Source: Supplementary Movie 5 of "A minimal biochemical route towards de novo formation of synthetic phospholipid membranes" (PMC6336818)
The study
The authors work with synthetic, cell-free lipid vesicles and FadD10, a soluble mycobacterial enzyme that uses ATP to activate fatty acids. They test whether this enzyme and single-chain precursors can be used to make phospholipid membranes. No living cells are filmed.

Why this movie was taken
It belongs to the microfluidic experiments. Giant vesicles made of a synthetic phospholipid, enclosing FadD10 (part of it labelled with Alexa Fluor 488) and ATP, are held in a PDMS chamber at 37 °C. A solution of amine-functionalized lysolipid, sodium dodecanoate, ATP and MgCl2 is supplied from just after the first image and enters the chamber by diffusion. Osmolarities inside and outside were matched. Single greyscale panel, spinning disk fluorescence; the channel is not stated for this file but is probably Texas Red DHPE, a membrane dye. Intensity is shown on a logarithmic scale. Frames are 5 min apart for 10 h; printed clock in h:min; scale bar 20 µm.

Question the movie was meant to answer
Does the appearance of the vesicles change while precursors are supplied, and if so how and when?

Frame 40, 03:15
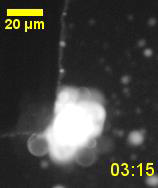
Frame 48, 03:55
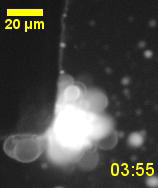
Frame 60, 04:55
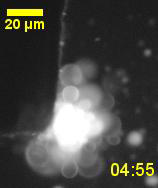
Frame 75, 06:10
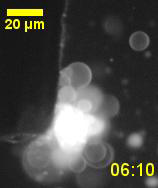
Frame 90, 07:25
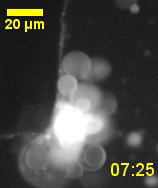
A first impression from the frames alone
Enclosed volume seems to grow despite matched osmolarities; the synthesis chemistry itself might draw water in. Seen: one 32 µm sphere becomes many round outlines, one of about 29-30 µm beside others of 11-16.5 µm, with the core still present. If roughly spherical, these exceed the starting volume. Area gain alone should make slack membranes, not round, taut ones. Known: acyl activation converts ATP to pyrophosphate, and aminolysis releases AMP, so one trapped solute becomes two. Inference (speculative): FadD10 turnover in the lumen raises osmolarity and inflates enzyme-containing compartments. Entry of dodecanoate or other permeant solutes, or transient pores, could do the same.

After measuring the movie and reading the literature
A few fed vesicles balloon; cause untested
In one isolated synthetic vesicle fed with membrane ingredients, the enclosed volume seems to rise about 5.5-fold while most smaller neighbours stay the same or shrink, and a rough budget suggests that left-over reaction products alone could not draw in that much water.

No test of cause is possible with these files: there are no 3D volumes, lumen leak marker, no-ATP vesicles or inactive enzyme. What can be checked is whether size rises, in how many vesicles, and whether by-products could plausibly be enough.

In the main movie net gain is not established. A 31-35 um sphere becomes many outlines, the largest about 29-32 um on a partial arc. As spheres they sum to about 22,000 um3, or 15,000 if only the largest is flattened, against a start of 16,000-22,000. Outlines nest and overlap, a focus step falls at frame 39-40, and the final footprint gain is slight at one threshold.

The best positive case is one isolated vesicle in Movie 4. It grows from about 13.6 to 25 um around a persisting core, a 5.4-5.9 fold volume rise if spherical. It is not typical. Among separately segmented Movie 4 vesicles 1 of 10 had doubled in volume at frame 48, 3 of 12 at frame 76 and 0 of 10 at the end, and none did so at a stricter threshold. One Movie 3 bubble grew from 5.1 to 9.5 um but draws on a bright parent. With unreactive lysolipid, 0 of 46 had doubled by 3:55, but 21 of 46 had shrunk, so this control also loses membrane.

Could by-products inflate the ring vesicle? At an assumed 0.1 Osm, trapped ATP falls about 160-fold short. If ATP enters freely while products stay, coupled synthesis would make about 46 times the visible new shell. Hidden lipid or uncoupled turnover could weaken this, so the idea is unlikely, not excluded.

I lean towards membrane supply from a multilamellar store with leaky filling. The internal membranes are documented. The leak is less certain than I first wrote: enzyme escaped a DOPC vesicle without dodecanoate, but remained with full precursors at 29 min. A tonicity gap from glycerol matching or colloid-osmotic swelling by retained enzyme remains open.

The paper prints the same growing vesicle (Supp. Fig. 14b) and discusses permeability, without measuring volume. The nearest opened paper saw area rise without volume during phospholipid production; osmotic growth by reaction is known in theory. What is left as new is one volume estimate, not a mechanism.

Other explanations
1. FadD10 product osmolytes inflate the lumen (the finding; about 7% as main driver). For: stoichiometry can add solute; growth needs the reactive lysolipid; enzyme is retained with full precursors. Against: the one Movie 4 vesicle gained about 5,900 um3; at an assumed 0.1 Osm this needs 5.9e-13 mol, and ATP trapped at 3 mM can add about 3.6e-15 mol (162-fold short; 97-fold at 0.06 and 486-fold at 0.3 Osm). With free ATP entry and both products kept, coupled synthesis would make about 46 times the visible new shell. Not an exclusion: osmolarity is not printed, new lipid could hide in the core, uncoupled adenylate hydrolysis would add solute without lipid.
2. Glycerol-based matching leaves a tonicity gap (about 20%). For: osmolarities were adjusted with glycerol, which crosses bilayers (established knowledge; assumed 4e-6 cm/s gives about 1 min for one bilayer, 3 h for 200); deliberate osmotic swelling also peels membranes off a core (Supp. Fig. 13c). Against: the control did not inflate, though it lost membrane and its matching is not described separately; most Movie 4 vesicles did not inflate.
3. Colloid-osmotic (Donnan) swelling by retained enzyme after small-ion leak (about 12%). For: enzyme retained. Against: no small-ion leak measured.
4. Flattening, overlap, fusion or focus (about 10%). Serious for the main movie; less so for the round, persistent Movie 4 ring.

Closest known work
NEAREST: PMC6336860 (opened passages): giant vesicles bud while making phospholipid; area rose, volume did not, in a hypertonic exterior. Left as new here: a volume estimate in one vesicle of a different chemistry, with no mechanism shown.
PMC4390847 (opened passages), PMC12113545 (opened passages), PMC8469938 (opened passages): theory and models where internal reaction changes volume by osmosis; the same principle as the finding, no FadD10.
PMC8252472 and PMC8306738 (abstracts only): enzymatic sucrose breakdown and urea-urease reactions that reshape or divide vesicles.
PMC4197780 (abstract only): swell-burst cycles under hypotonic stress.

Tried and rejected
Summed circles in the main movie as volume (overlap, nesting, 2D). Cluster footprint (threshold-dependent, focus step, little final gain). Two Movie 4 trackers: one locked on the core, one failed late; replaced by the outside-edge upper-arc fit. Population tracking added on review: it went against a general claim of inflation. Total fluorescence (log-scaled, saturated). Control volume proxy after frame 60 (fusion and spreading). Movies 1 and 2 not opened: different experiments by caption.

